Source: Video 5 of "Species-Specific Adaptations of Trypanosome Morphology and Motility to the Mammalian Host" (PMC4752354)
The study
The authors use high-speed light microscopy to film and compare the swimming of four livestock-infecting trypanosome species, taken from infected animals, in blood, in media of different viscosity and among micropillars.

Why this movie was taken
It is one of the example movies for sorting cells into motility types by the path they take during a 16 s recording. It shows live, unlabelled Trypanosoma congolense in a fresh wet film of mouse blood, so blood cells are also in view; the strain is not stated. It is a single greyscale panel with no fluorescent marker. Videos were captured at 500 frames per second; the playback rate is not given, and no clock or scale bar is visible in the frames seen. The yellow words "intermediate" and "tumbling" are the authors' class labels. The white line, numbered 1, is a drawn track of one cell (in a companion movie, of its posterior tip). The black circle is a drawn overlay, 25 µm in diameter according to the companion movie, used for the classification.

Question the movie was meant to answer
How does a T. congolense cell move through mouse blood over several seconds, and does its manner or direction of movement change?

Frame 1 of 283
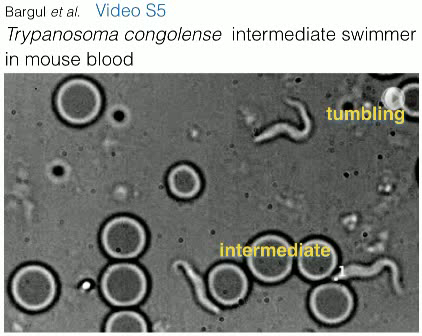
Trypanosomes share a thin film of mouse blood with round red cells, probable platelets and small plasma particles, which act both as obstacles and as surfaces to push against or stick to. Each *T. congolense* cell is a slender, flexible body with one flagellum attached along its length. In trypanosomes generally, dynein-driven bending waves run mostly from the flagellar tip at the thin anterior end toward the base near the thicker posterior. They deform the whole body and pull the cell forward, flagellar tip first. Waves running from the base instead can cause backing up or reorientation, so the balance between beat modes, together with contacts, decides whether a cell travels or tumbles. *T. congolense* is also known to adhere to red cells. The recording tests whether one cell keeps its direction or switches behaviour.

At the start, the tracked cell has its thicker end, probably the posterior, beside the junction of two red cells, while its thinner end curves into open plasma. Its bends fit an active beat, though one frame cannot show motion. A second trypanosome lies along a red cell, perhaps attached, and a third is sharply bent in cell-free plasma. The track has only its starting point, so no displacement is recorded yet.

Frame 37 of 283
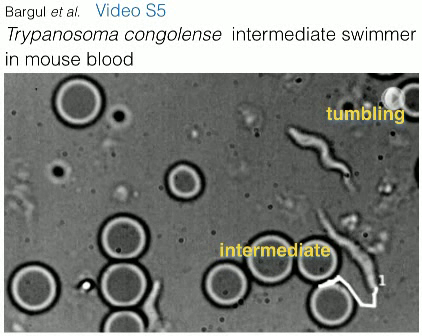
The tracked trypanosome turns around more than it travels, folding its flagellar end back on itself and then drawing the body through the bend. Its posterior first slips a little deeper between the two red cells, perhaps from recoil or a brief reversed beat. The thin anterior then hooks into a hairpin, and the bend shifts toward the posterior, which swings free as the cell straightens, now facing almost the opposite way. This order fits a large tip-to-base bend plus forward pull, though single waves cannot be followed here. The posterior's net displacement is only about one red-cell diameter.

The trypanosome in open plasma also loops its anterior, then advances thin end first, so turning does not require red-cell contact. The second cell leaves its red cell and enters a crevice beside the stacked cells; any attachment suggested earlier was therefore loose or brief. The red cells barely move, probably because the film confines them.

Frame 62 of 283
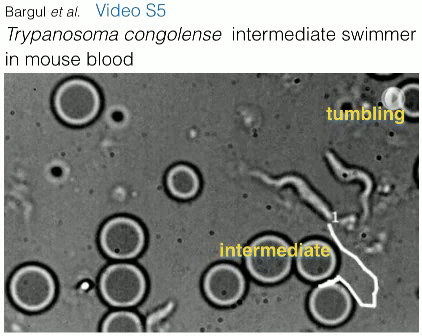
The tracked trypanosome now converts its beat into travel. It swims thin end first away from the red cells, and its posterior arrives almost where its flagellar tip had been, an advance of nearly one body length. This supports the earlier assignment of the thin end as anterior. Progress is uneven: the nearly straight cell creeps at first, then moves faster as its anterior bends more strongly. A hook forms near the tip and later lies further back, as expected for a tip-to-base wave pulling the cell forward, though single beats may be missed. The anterior also swings to one side and the body begins to follow, so the tip probably steers as well as pulls.

The second trypanosome in open plasma advances about half as far. Its anterior curls and then points more steeply toward the debris, so it turns while travelling. The cell beside the stacked red cells swings its visible end away from them, again suggesting loose contact there.

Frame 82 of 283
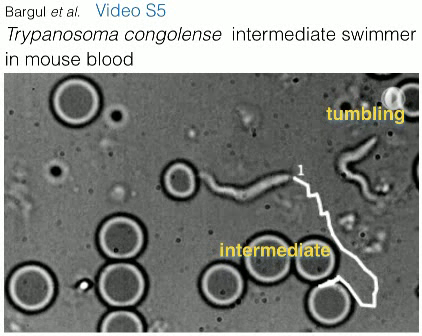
The tracked trypanosome keeps swimming flagellar tip first and turns its whole body onto a new heading, driven by a series of bends that arise near the tip. A fresh bend appears there about every five or six frames, lies further back along the body in the following images, and is replaced by the next. In the plasma each bend stays put or slips slightly backward while the body moves forward past it, which is what tip-to-base waves pulling the cell forward would produce. Only three or four distinct images cover each bend, so a still faster beat is not excluded. The posterior first swings sideways into line, then follows forward, and moves fastest at the end, when the body's curvature reverses as the opposite bend reaches the thick part of the cell. It gains about 9 µm, a little over one red-cell diameter and roughly 2–3 µm per visible bend. The anterior tip has now reached a lone red cell, which looks slightly narrowed, perhaps from a push or tilt; adhesion cannot yet be judged.

The second trypanosome in open plasma changes shape more than place. Its anterior swings from one debris clump to another, then the body folds into a sharp V as its posterior swings round, which halts its earlier advance. The cell beside the stacked red cells has slipped out of view.

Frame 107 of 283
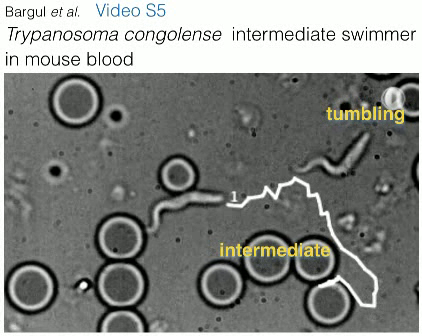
The tracked trypanosome slips past the lone red cell and keeps swimming flagellar tip first, so their contact is loose, with no sign of firm adhesion. Its tip first pokes a small notch into the red cell's edge, then slides along that edge and out beyond it, and the contact passes from the tip to mid-body. The red cell is dented, then flattened along the side facing the parasite, and rounds up again with only a slight shift, which favours a push on an elastic cell over simple tilt and puts the two cells at about the same depth. The posterior advances about one and a half red-cell diameters but zigzags as it goes, probably because bends arriving from the anterior wag it sideways. Finally the anterior bends sharply toward the stacked red cells, perhaps beginning another turn.

The second trypanosome, labelled tumbling, leaves the debris and first backs up, posterior first, by about 3 µm. Its V-shaped bend stays nearly in place in the plasma while the body slides back through it and the limb in front of it shortens, so the bend shifts toward the tip; this favours a brief base-to-tip beat over recoil. Its anterior then curls tightly and reopens toward the tracked cell's old path, while its posterior returns nearly to where it started: the cell reorients with little net travel.

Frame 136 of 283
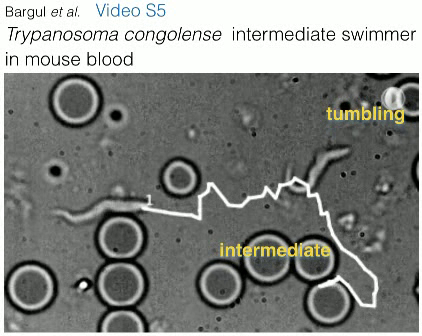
The tracked trypanosome rounds the stacked red cells and then swims on, so its sharp anterior bend did not become the turn I suggested. The flagellar tip works up the end cell's edge, hooks over its top and swings out beyond it. Opposite bends form behind the tip and then lie further back, again as expected for tip-to-base waves. While the tip is finding its way past, the posterior mostly wags sideways, up beside the lone red cell and back down. Once the body straightens, the posterior makes most of its nearly two-diameter advance in a quick final run. The red cell probably acts as a wall that guides the parasite or gives it a surface to push against; it barely moves, and the parasite does not stick to it.

The tumbling cell unfolds its V, swings into near-alignment, then hooks its anterior again. Its posterior shifts only about half a red-cell diameter, so its beating still reshapes and reorients the cell more than it carries it forward.

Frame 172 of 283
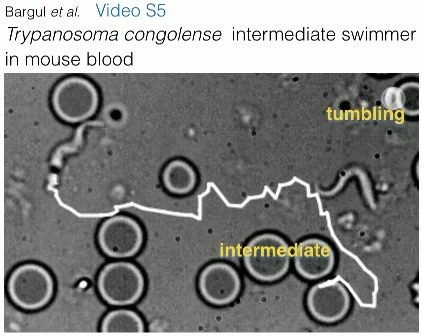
The tracked trypanosome turns roughly a right angle without stopping to tumble, by bending its flagellar end toward a small dark particle and pulling the body round the corner. The bend holds nearly the same place in the plasma while the body feeds through it, again as expected for a wave moving from tip to base. The posterior first creeps along the stacked red cells, surges as the body straightens, then slows; net gain is about two red-cell diameters. The particle barely moves as the cell slides past, so the cell probably passes above or below it. Tighter, opposing bends then form in the anterior. The tip meets another red cell and deflects along its edge, so beating continues while progress slows, probably through steric hindrance.

The tumbling cell swings its posterior against a debris particle and keeps it there while its anterior curls and reopens, a probable pivot or brief contact. The posterior then swings free as the body refolds into a V, so reorientation still dominates over travel.

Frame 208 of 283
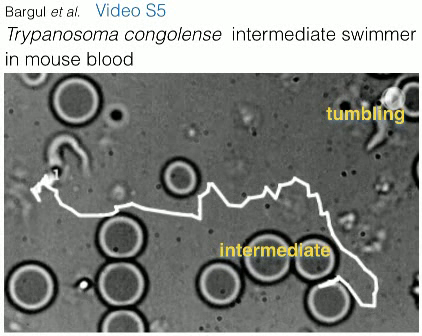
The tracked trypanosome stops advancing, backs out of an obstacle and starts to turn round. Its flagellar tip slides from the red cell's edge into the gap beside the neighbouring dark body. While the anterior works there, the posterior creeps backward by slightly less than half a red-cell diameter and the tip withdraws. As it backs, its main bend shifts toward the tip and the limb ahead of it shortens; recoil alone would not be expected to move a bend along the body, so a brief base-to-tip beat is the likelier cause. In *T. brucei*, dense obstacles favour just such a reversal (PMC3499580). The anterior then folds quickly into a hook that lengthens into a hairpin as the posterior is pulled forward again, consistent with renewed tip-to-base beating. The tip now faces back toward the old path, with little net travel. Neither obstacle visibly moves and the tip comes free, so nothing suggests firm adhesion.

The tumbling cell does the opposite. It curls its anterior, straightens and runs thin end first for over one red-cell diameter, then slows near another red cell, its front partly hidden by the label. A tumbling cell can therefore still make short runs.

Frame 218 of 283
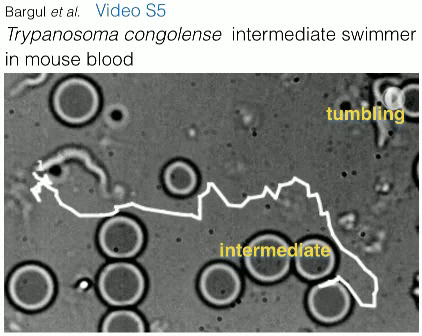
The tracked trypanosome unfolds its hairpin and sets its flagellar end back toward the region it came from, so it is reversing heading more than travelling. The body opens into a broad arch: the anterior reaches toward a pale particle while the posterior swings the other way, around the small dark particle, by slightly under half a red-cell diameter. Because the two ends move apart, the body is not simply being drawn through a fixed bend as in its earlier right-angle turn. Elastic straightening, together with active unbending by the flagellum, would push both ends outward. A shallow opposite bend also forms behind the tip, so beating probably continues. The dark particle stays put and thus gives no evidence of being dragged or stuck.

The tumbling cell's short run has ended: its anterior now hooks beside the red cell while its posterior swings about 3 µm sideways. At the field edge, a curved outline opens into a slender, wavy body, probably another trypanosome straightening.

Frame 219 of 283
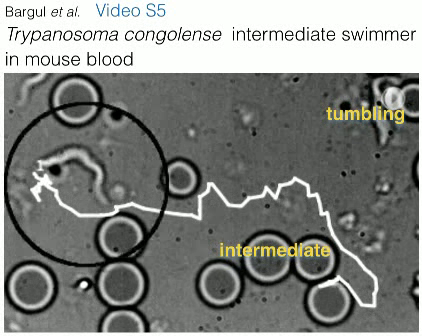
The tracked trypanosome is bending its flagellar end while its posterior stays almost still, so it is still reorienting rather than advancing. The shallow opposite bend behind the tip deepens into an S, and the tip shifts by roughly 1 µm beside the pale particle, back toward the old path. This growing bend supports continued dynein-driven beating over passive straightening alone, though its direction of travel cannot be read from one step.

The authors' circle now gives a scale: the body is about 14 µm long, and the posterior lies roughly 50 µm in a straight line from its start, about two circle diameters. The cell has clearly travelled, but its latest track is a tight tangle. The circle probably marks where the authors judge that directed swimming gives way to local turning; later frames must test that.

The cell at the field edge swings to a steeper angle, so it is also beating. The tumbling cell barely changes.

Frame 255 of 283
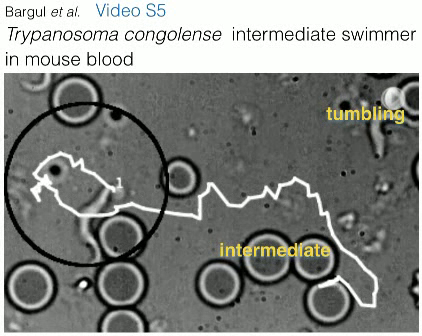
The tracked trypanosome turns its reversal into a short run, then stalls beside the stacked red cells. It again leads with the flagellar tip and feeds its body through the bend near the pale particle. Its tip crosses the old path and slides down the edge of the top red cell. The posterior surges, slows and zigzags, speeds up again, then nearly stops, ending about 12 µm away, just under one body length. New anterior bends form beside the stack while the rear swings toward the pale particle, so the flagellum still beats although progress has stopped; probably the red cells, which stay put, block or deflect the tip. The posterior has looped back without leaving the circle, which supports reading it as a zone of local turning, though one that includes real runs.

The tumbling cell backs away from the red cell it had run into: its posterior leads by about 4 µm while its anterior, hooked beside that cell, draws back behind the label. The anterior then reappears pointing toward the nearby field edge, on a new heading, and the posterior regains part of the distance, leaving a net shift of only about 2 µm. Backing up and reorienting at an obstacle is thus not unique to the tracked cell. The cell at the other field edge keeps changing curvature, so it too is beating.

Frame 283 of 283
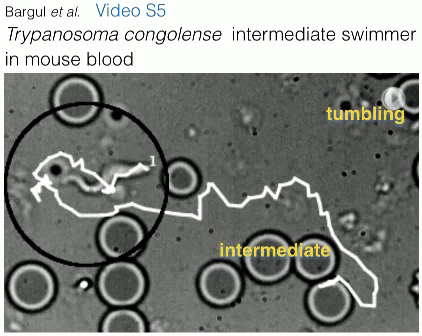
The tracked trypanosome gets out of the dead end by backing up. Its flagellar tip first probes the crevice between two stacked red cells while the posterior barely moves. The tip then hooks and pulls free, and the posterior leads the cell about 6 µm toward the lone red cell, moving most at the end. One bend runs off the tip while another, behind it, tightens into a hairpin; as the rear slides away, this hairpin shifts toward the tip and even moves a little the opposite way through the plasma, the reverse of the earlier forward swimming. This favours base-to-tip beating over recoil alone, as described for *T. brucei* trapped among dense obstacles (PMC3499580). The hairpin then opens, leaving the cell's long axis turned by about 70°, with its anterior pointing toward the small dark particle.

The tumbling cell swings its posterior round and then swims off tip first, covering about 6 µm before it passes almost wholly out of the field, so it too makes another short run. The other edge cell also leaves view. The tracked posterior ends inside the circle. "Intermediate" therefore fits: a long directed run, then local turning with short forward and backward runs, probably prompted partly by obstacles.

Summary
*T. congolense* swims with one flagellum attached along its body, so each beat bends the whole cell. In trypanosomes generally, tip-to-base waves pull the cell flagellar tip first and base-to-tip waves can reverse it. No clock is visible, so times are frame numbers.

- Frames 1–37: the tracked cell folded and turned by about 140° beside two red cells.
- Frames 37–172: it swam tip first, driven by successive bends that formed near the tip and passed rearward along the body. It slipped past a lone red cell, rounded a stack of red cells and turned about a right angle without stopping. Its posterior ended roughly 46 µm in a straight line from its start.
- Frames 172–219: progress stopped near another red cell; the cell backed slightly, folded and reoriented.
- Frames 219–283: it made a short run, stalled at the stack and backed out about 6 µm, ending roughly 33 µm from its start.

A neighbouring cell mostly folded, pivoted and backed up locally, with short tip-first runs, the last carrying it almost wholly out of the field. Red cells barely moved, acting as walls and guides.

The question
The tracked cell moves by directed, tip-first swimming with frequent turns, and both its manner and direction of movement change. It first turns (frames 1–37), then travels (37–172), then turns locally with short forward and backward runs (172–283). The final track loop lies inside the 25 µm circle, as "intermediate" implies. The movie answers clearly for this cell's path, and partly for mechanism. During forward swimming (clearest in frames 58–82) a new bend arises near the tip about every five or six frames and shifts rearward, fitting tip-to-base beating; in both backing episodes bends shift toward the tip, favouring a reversed beat. Only a few distinct images cover each bend, because over a third of the frames nearly repeat the one before, so a faster beat could be hidden. The movie cannot show how common this behaviour is, or prove that obstacles caused the switch.

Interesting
1. Backing out of obstacles (frames 178–200 and 255–283). Both times the posterior led and a bend shifted toward the flagellar tip; a neighbouring cell also backed up beside a red cell (frames 226–248). In *T. brucei*, closely spaced obstacles favour beat reversal and backward swimming (PMC3499580), so mechanical blockage may do the same here and help cells escape dead ends. The backing is clear; the trigger is a guess. Test: map curvature in the original 500 frames-per-second data and count reversals in dead-end versus open micropillar arrays.

2. Contact without sticking (frames 82–136). The cell slid past red cells, denting and briefly flattening one, although *T. congolense* is known to adhere to them (PMC5349194). Adhesion may depend on strain, cell state or contact site. I am confident for these contacts, but one cell is a small sample. Test: measure contact durations across strains, with sialidase-treated red cells.

3. Runs by the "tumbling" cell (frames 172–208 and 258–283). It advanced over one red-cell diameter tip first, resumed turning, then swam tip first for about 6 µm to the field edge. Motility classes may be switchable states rather than fixed types; cell-cycle stage could also matter. Moderately sure of the runs, unsure of their meaning. Test: track cells for minutes, then stain DNA to stage them.

